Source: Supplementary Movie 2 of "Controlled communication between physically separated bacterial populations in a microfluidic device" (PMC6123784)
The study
The authors build a PDMS microfluidic chip in which two E. coli populations grow in one trapping chamber, divided by PDMS pillars with cellulose nanofibrils packed between them. They test signalling by the small quorum-sensing molecule AHL between the two sides. Channels along the outer ends supply medium and carry off excess cells.

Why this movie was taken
It tests a sender-receiver pair with feedback circuits. Sender cells carry luxI (makes AHL), aiiA (degrades AHL) and gfp, all under the AHL-activated lux promoter. Receiver cells make sfGFP and AiiA in response to AHL but have no LuxI. Green is GFP in senders and sfGFP (a brighter, fast-folding form) in receivers; grey is phase contrast. One trap is shown, with the pillar rows and filter between the two sides. Which side holds the senders is not stated for this movie; in another experiment of the paper they were on the right. Images every 3 min, 20x, 37 °C; a clock is printed (units not labelled). No scale bar is visible in the frames supplied.

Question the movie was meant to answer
How does green fluorescence change over time on each side of the filter, and how do the two sides compare?

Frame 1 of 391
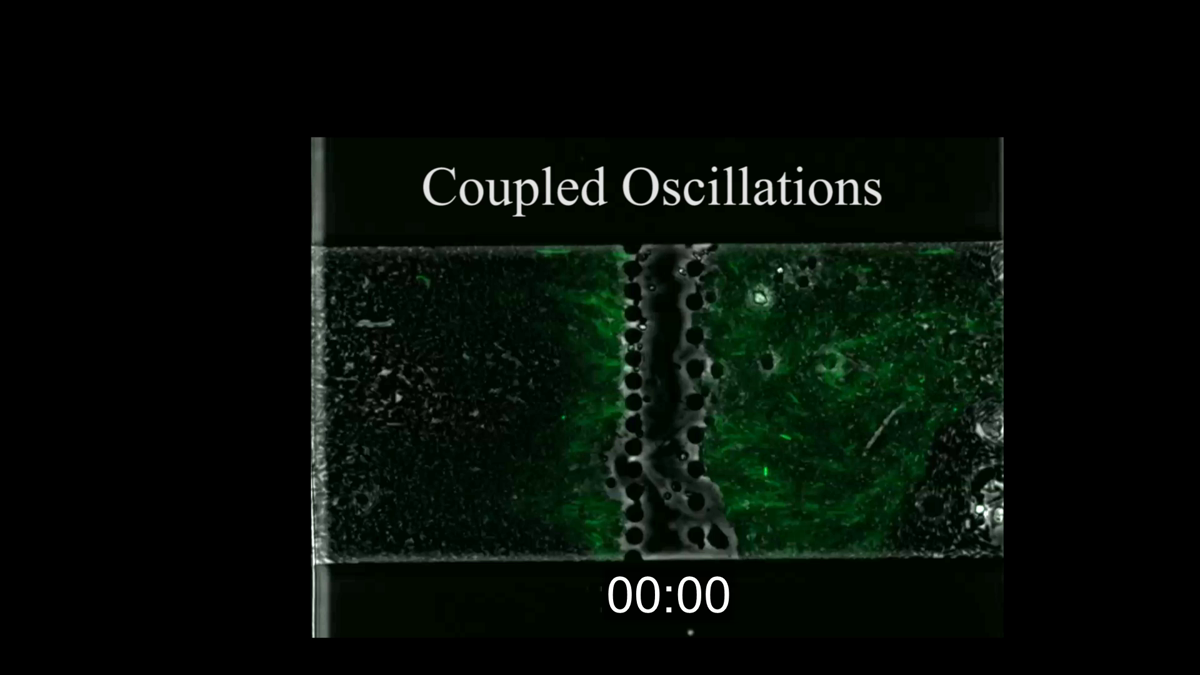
Two E. coli populations share one chamber but are kept apart by pillars packed with cellulose nanofibrils, which should hold back cells while letting small AHL molecules through. In senders, AHL activates the lux promoter (in lux circuits generally, via LuxR), so LuxI makes more AHL while AiiA, from the same promoter, destroys it. Fast positive feedback with delayed negative feedback can give repeated pulses. Receivers cannot make AHL; they only report it with sfGFP and degrade it with AiiA. The experiment asks whether sender dynamics cross the filter and drive the receivers.

The circuits are already partly on. One population expresses the reporter moderately across most of its area, except a dark corner beside its outer channel, where flow may be removing AHL or cells may be sparse. The other expresses it only in a band against the filter, fading to dark toward its own channel. That gradient fits AHL entering through the filter and being lost to AiiA, dilution and washout, so the broadly lit side is probably the senders and the banded side the receivers. It is also the right side, as in the paper's other experiment. A few much brighter single cells show uneven expression. One frame cannot tell whether expression is rising or falling, since GFP can outlast the AHL that induced it.

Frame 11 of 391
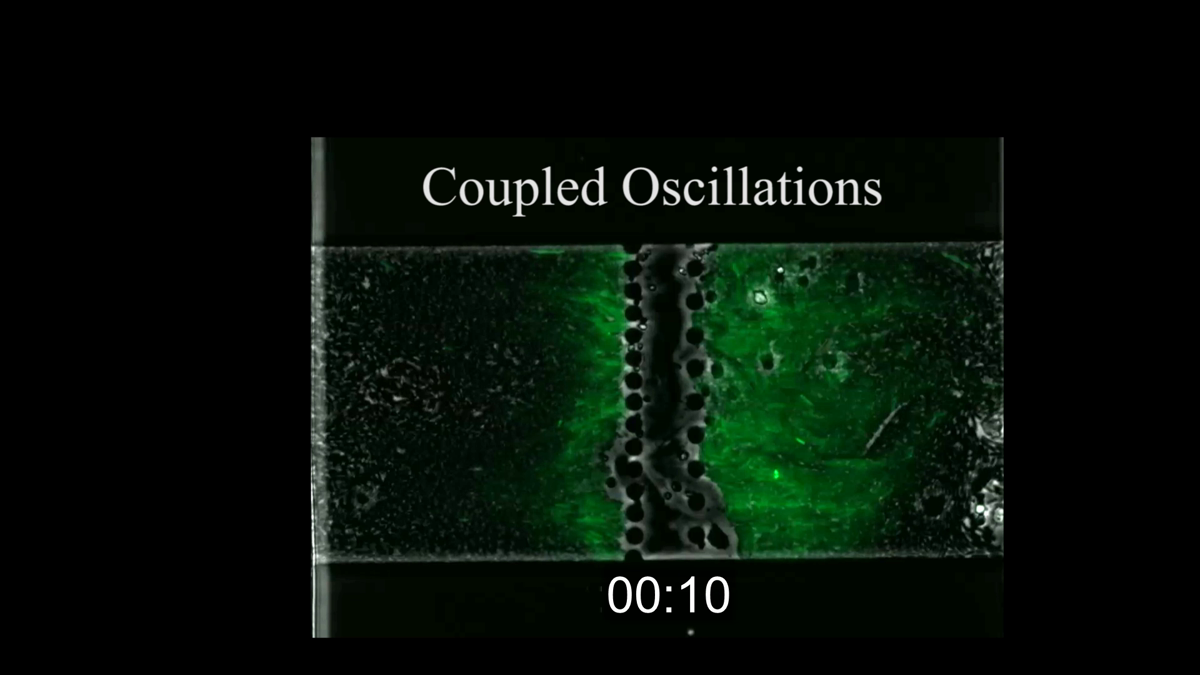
The probable senders are entering a new round of lux activation, strongest near the filter. GFP there first holds or dips slightly, then climbs steeply from about 00:05, while cells toward the outer channel lose most of their signal. AHL probably builds up best at the filter end, farthest from the flowing medium, so the LuxI positive feedback ignites there. Near the channel, washout keeps AHL low, and GFP probably falls through growth dilution and the outflow of older cells. The broad, moderate signal at the start now looks more like the tail of an earlier activation than a steady state.

On the other side, the receivers' sfGFP band also brightens, clearest by 00:10, and reaches somewhat farther from the filter. That fits more AHL crossing, with its range limited by AiiA, dilution and washout. The rise roughly accompanies the senders' or trails slightly; any delay is too short to resolve here. One rise does not yet show oscillation.

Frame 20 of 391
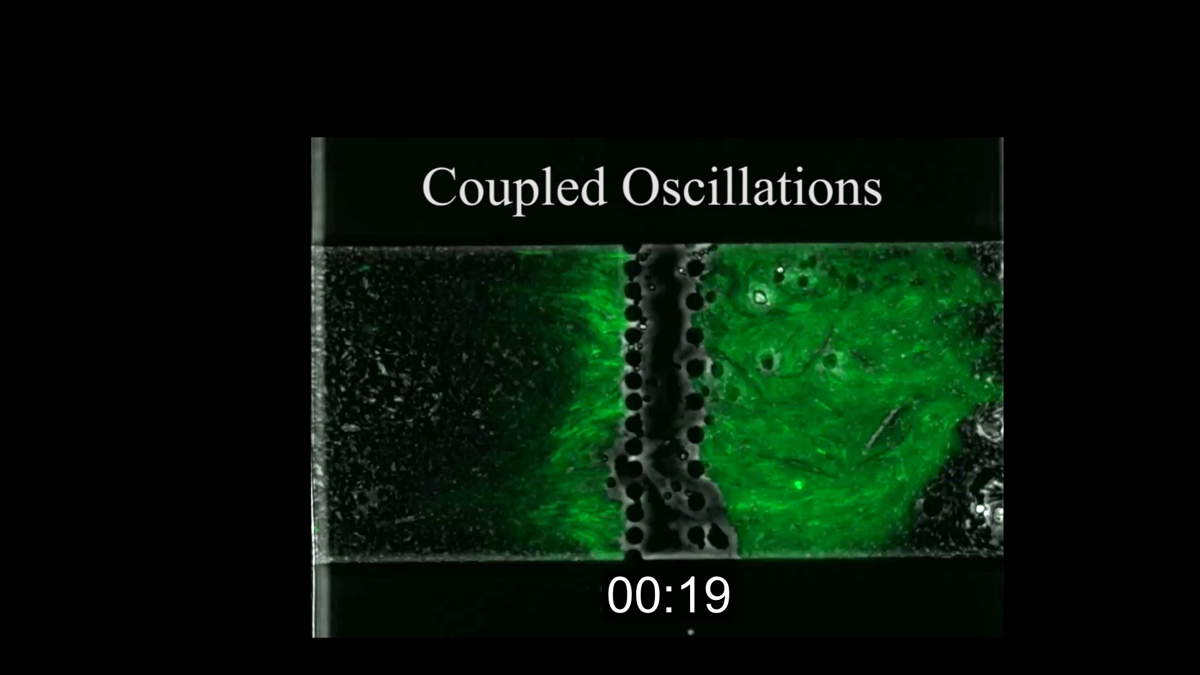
The senders' lux activation spreads outward as a front, from the filter half toward the outer channel. The front covers most of the population by about 00:14 to 00:16, then GFP brightens in place through 00:19. A likely mechanism is a relay: activated cells make LuxI, their AHL pushes neighbours over threshold, and those make more. Outer cells become about as bright as cells by the filter, which fits local amplification better than AHL simply thinning with distance. Washout near the channel therefore delayed ignition rather than preventing it, as my last note implied. One sharply bordered corner stays dark, perhaps because flow flushes AHL there or its cells do not respond.

The receivers also brighten, but their sfGFP stays concentrated beside the filter and reaches only slightly farther. Without LuxI they cannot relay the signal, so AHL probably fades within this band. The contrast strengthens the side assignment. Neither side has clearly begun to fall, so a full cycle is not yet shown.

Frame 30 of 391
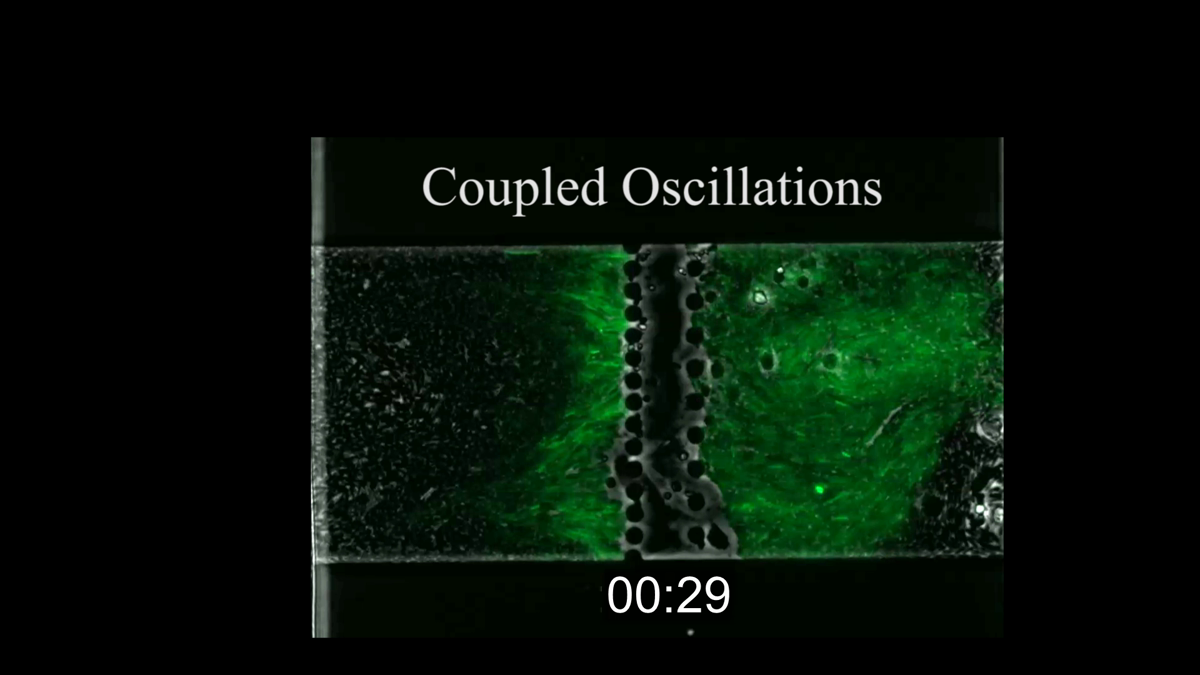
The senders' pulse has peaked and is now collapsing. GFP holds near its maximum until about 00:22, then falls through 00:29. AiiA, made from the same promoter as LuxI, has probably accumulated enough to pull AHL below threshold and shut off the lux promoter. The remaining GFP would then be diluted by growth, plus any proteolysis. A very bright sender drifts slowly toward the outer channel, as expected if dividing cells push their neighbours out. The fall is uneven: senders by the filter and along one side wall dim early, while a middle-to-outer swath stays brighter. Since the filter half ignited first, it may also be shutting off first.

The receivers turn down at almost the same time, and their sfGFP band stops advancing. They lose about a quarter of their signal by 00:29, while senders in the filter half lose nearly half, so the receivers now look relatively brighter beside the filter. Residual AHL in the barrier, or slower clearance of the brighter, fast-folding sfGFP, could account for this. The senders have now shown a rise and a fall, but not yet a repeat.

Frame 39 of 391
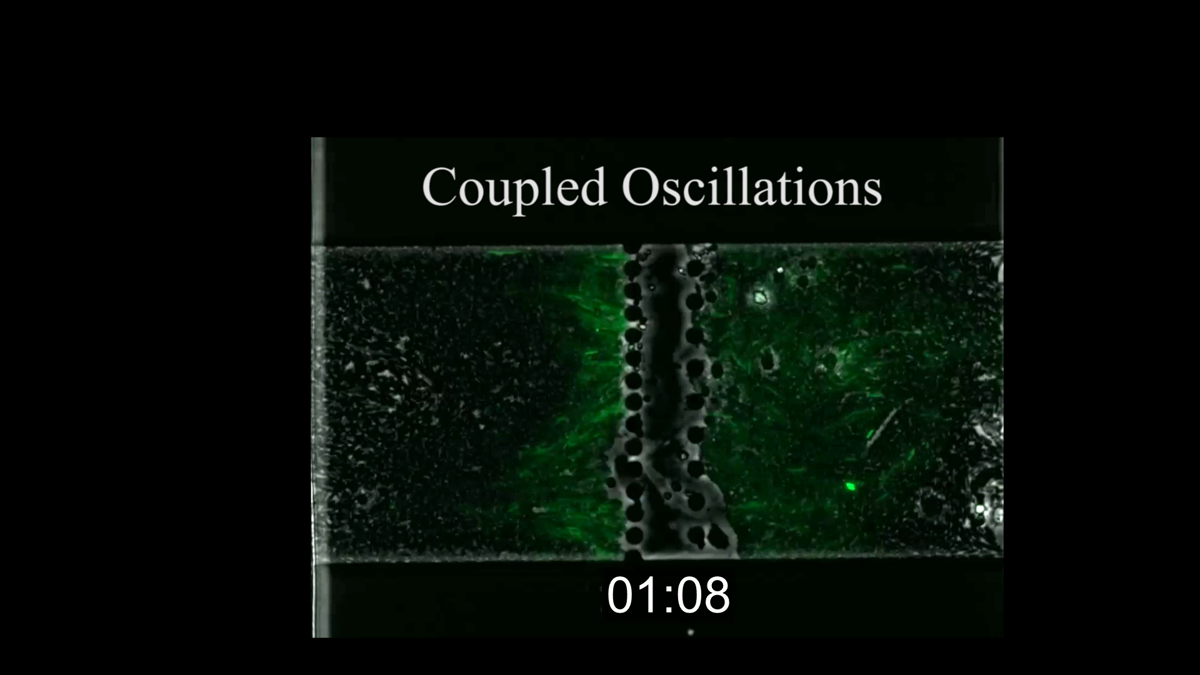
The senders have almost completed the off phase, and the receivers are going down with them. Sender GFP falls steadily: the bright middle-to-outer swath shrinks from the channel side, leaving only faint signal in the middle and filter half. The lux promoter is probably off, with AiiA holding AHL below threshold while growth, outflow and possibly proteolysis clear GFP. The filter half began to dim first, but the outer cells end darkest, probably through stronger washout. One very bright sender stays bright as it drifts outward, so it is an outlier, perhaps damaged.

The receivers' sfGFP band dims clearly too, reaching half its fall only about 2 min after the senders, but it keeps more of its signal and ends as the brighter side. A shallower decline nearly in step fits a population driven by sender AHL, though persistent sfGFP would also leave a higher floor.

The clock passes from 00:29 to 01:00 in one frame, so it counts video seconds and frames. Many frames also repeat the image before them, so elapsed time must be counted in new images, 3 min apart: this interval spans about 18 min. A repeat pulse is still needed to show oscillation.

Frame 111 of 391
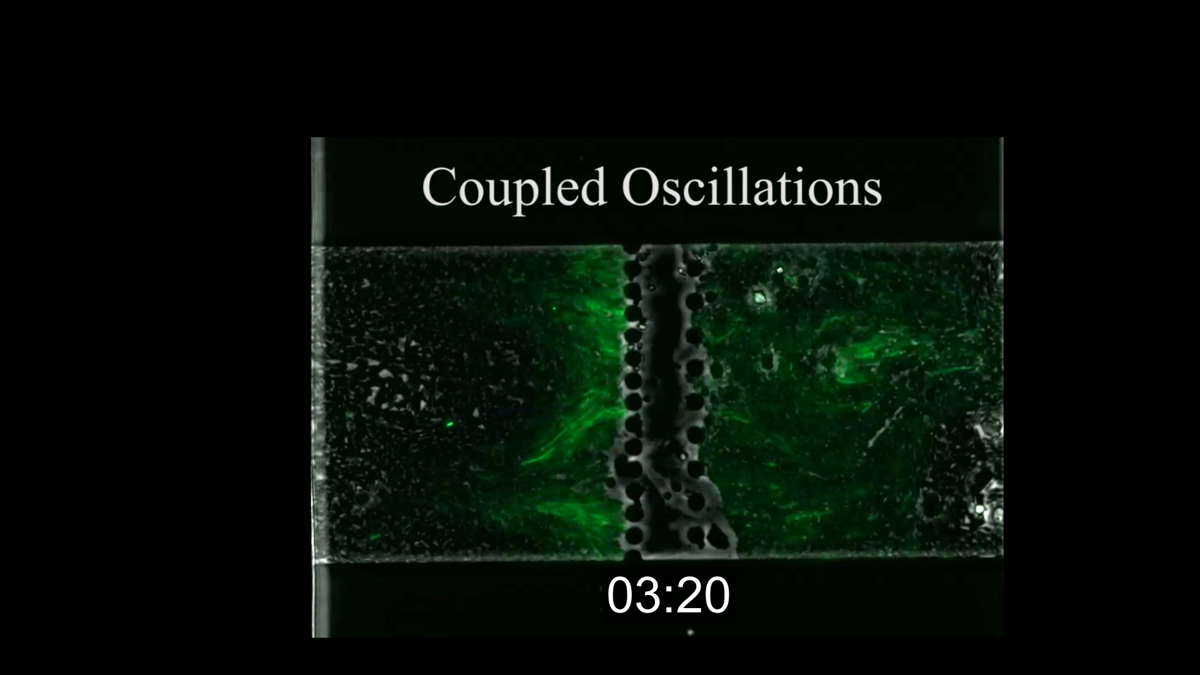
The senders have fired twice more, so the lux circuit is oscillating rather than giving a single pulse. Sender GFP re-lights after 01:11, peaks near 01:27 and bottoms out around 02:17, then rises again, peaks near 03:05 and is nearly gone by 03:20. Each time cells in the filter half ignite first and the signal sweeps toward the outer channel, whose cells follow about 7 to 9 min later. LuxI/AHL feedback followed by AiiA probably drives each round. Peaks are about 22 new images apart, so the period is roughly 65 min.

The receivers follow without their own LuxI. They rise almost with the senders: at 02:26 both sides are a little past halfway, with receivers only about 3 to 4 min behind the senders nearest the filter. AHL therefore seems to cross quickly. The fall separates them more: at 03:20 receivers keep over half of their signal while senders keep about a quarter. Receiver signal also clears about half as fast, so sfGFP persistence could produce much of this trailing edge, along with AHL lingering by the filter. The receiver response still fades with distance from the filter. Senders behind an obstacle stay brighter, perhaps sheltered from outflow.

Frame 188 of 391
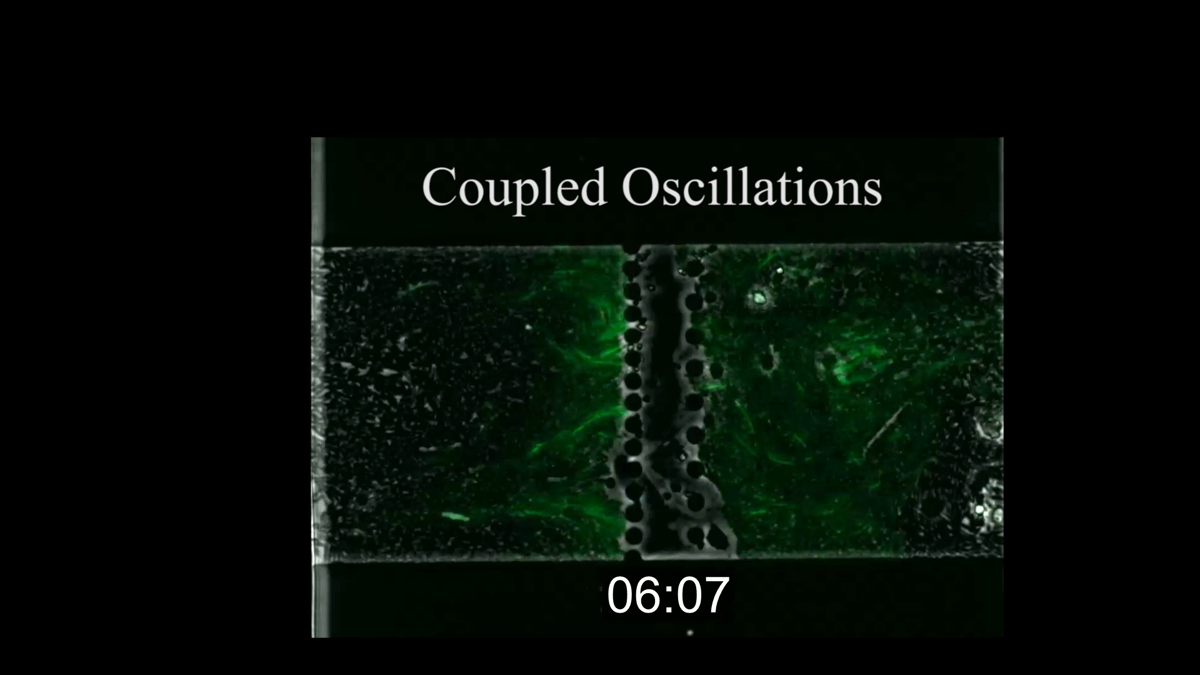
The coupled oscillation is still running, and the senders pass through two more pulses to return to almost the same low state they had at 03:20. One peaks near 04:13. Then, from a trough near 05:03, sender GFP re-ignites in the filter half by 05:08, spreads outward to fill most of the population by 05:13, peaks around 05:20 and is largely gone by 06:07. The two peaks are about 22 new images apart, so the period holds at roughly 66 min. Signal again falls early beside the filter and one side wall, so the LuxI/AHL relay and AiiA shutoff probably repeat in a similar spatial order.

The receivers stay locked to this rhythm and nearly in step with it. Their sfGFP is lowest around 05:05 and brightest around 05:20, the same as the whole sender population to within one or two images, and only their fall trails, by about 4 min. Their swing remains shallower and confined near the filter, as expected for driven cells without LuxI. Both receiver peaks are weaker than the one near 03:07, although sender peaks hardly change, so something between AHL release and sfGFP, perhaps barrier crossing or cell packing, probably varies. Senders behind the obstacle keep GFP through each trough.

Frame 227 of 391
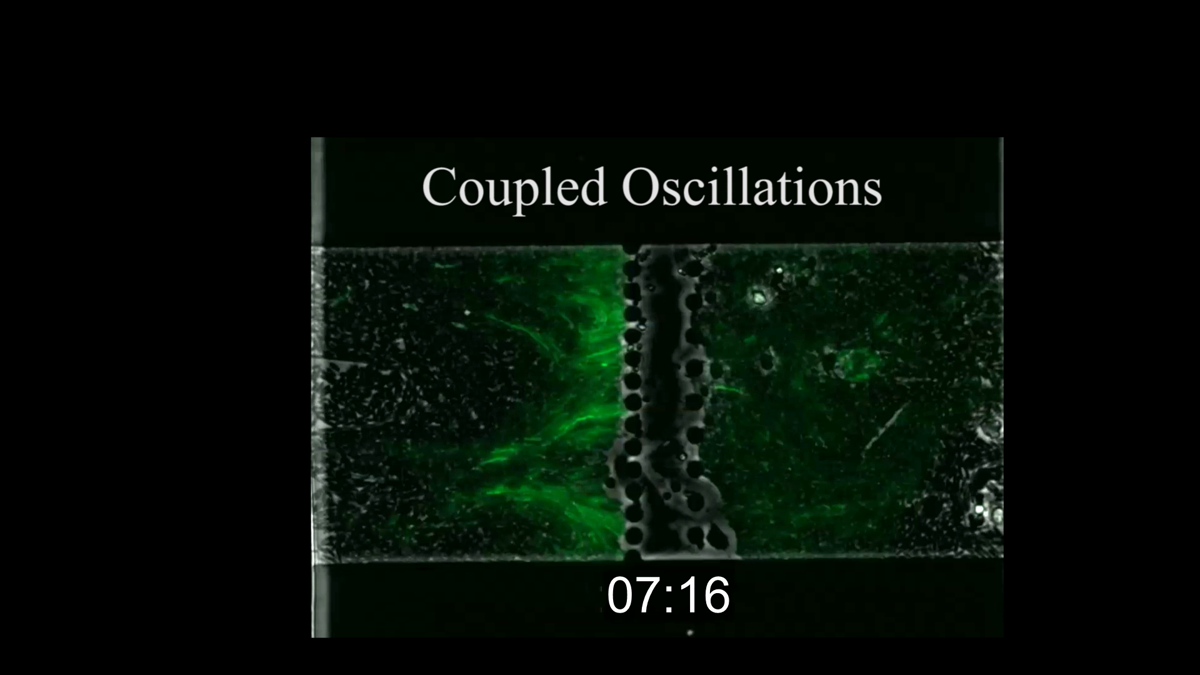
The senders complete another full lux cycle and end dark again while the receivers are still lit, so the coupled rhythm is holding. Sender GFP is lowest around 06:10 to 06:14, covers most of the population by 06:20, reaches the outer channel along one lane by 06:26, peaks near 06:28 and collapses by 07:16. This peak follows the last by about 66 min. The steep, broad fall fits AiiA destroying the shared AHL, with growth and outflow clearing GFP.

The receivers respond much more strongly this time: their peak sfGFP beside the filter is about 60% higher than in the last pulse, while the sender peak is unchanged. More AHL crossing, denser receivers by the filter or slower loss could each explain that. Receiver sfGFP is rising by 06:20, peaks near 07:01, about 5 min after the senders, and is still over half its peak at 07:16. Its outward reach follows curved streams of cells moving away from the filter, so growth carries already-induced receivers toward their channel; distance from the filter therefore need not map AHL alone. Senders behind the obstacle again hold residual GFP, consistent with slower movement there. The sharply bordered corner stays dark.

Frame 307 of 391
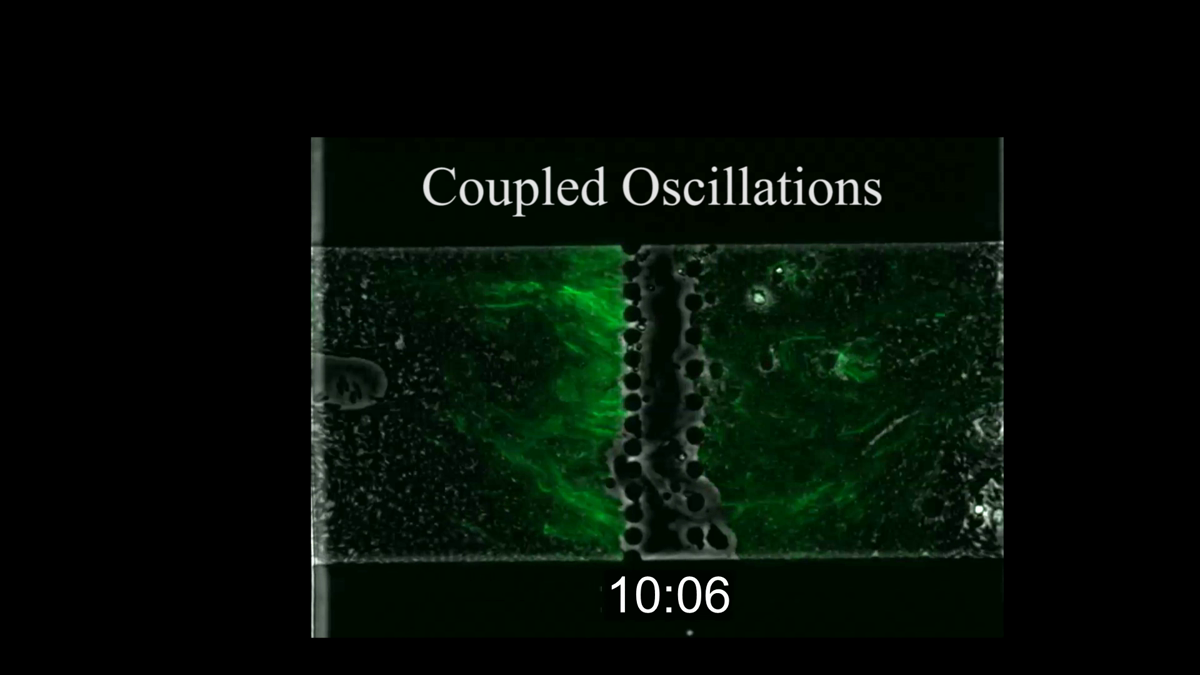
The lux circuit is still cycling: after two more rounds, the senders are nearly dark again while the receivers remain lit beside the filter. One sender pulse peaks near 08:09. The next starts from a low around 09:01, re-ignites by 09:07, fills most of the population by 09:12, peaks around 09:19 and fades by 10:06. Rise and fall each take about 20 min, so switching on and clearing are equally quick. The last two peak-to-peak intervals are about 72 and 69 min, slightly longer than the earlier 66.

The place of ignition is changing. In both pulses senders behind the obstacle light up 2 to 4 min before those in the filter half, as at 09:07, where they are brightest. Cells there move several times more slowly than in the lanes beside them, so retained AHL may help seed ignition, although leftover GFP also contributes. Lit cells partly fill the dark corner by 09:16 to 09:21. Because AHL diffuses and the border stays sharp, the dark cells are perhaps non-responders being displaced.

Receivers are lowest around 09:05 and peak near 09:22. They now rise about 4 min, peak 5 to 6 min and fall about 9 min after the senders. Their proportionally shallower, filter-bound swing fits passive driving by sender AHL.

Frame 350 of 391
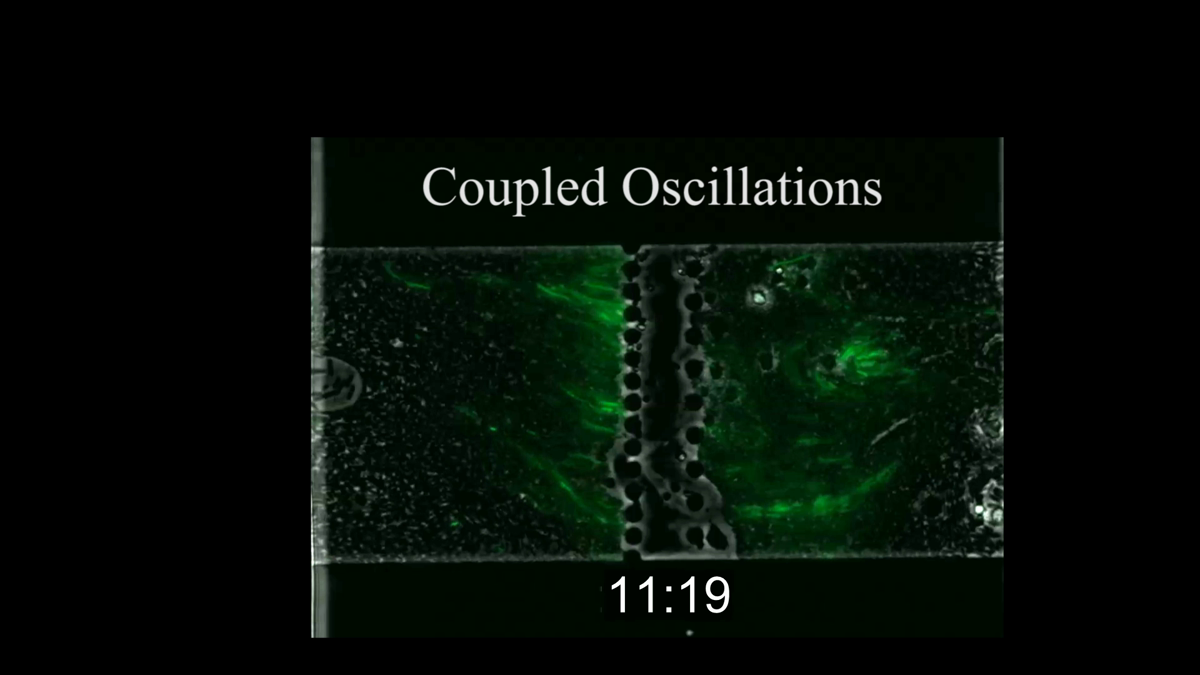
The senders complete another lux cycle and are probably starting the next. At 10:13, GFP brightens behind the obstacle and in a stream along one side wall while most senders are still dim. The population then switches on by 10:20, peaks near 10:27 and is nearly dark by 11:12. The same two places brighten again by 11:19, so renewed expression, not just leftover GFP, marks them as likely seeds, leading the filter half by about 3 to 4 min. Behind the obstacle, slow cell movement suggests sheltering, which may let LuxI-made AHL reach threshold first; the side-wall stream moves about as fast as its neighbours, so its early start has another cause. This peak comes about 67 min after the last.

The senders lose about two thirds of their GFP between 11:05 and 11:12, about 15 min. Growth dilution alone would probably remove less than half in that time, so proteolysis or outflow likely helps.

The receivers are dimmest around 10:15, peak near 11:00, stay lit at 11:12 after the senders collapse, then dim. Their peak sfGFP is about a quarter lower than in the last pulse and the band looks narrower than at 10:06, although senders fired as strongly, perhaps because less AHL crosses or outflow is faster.

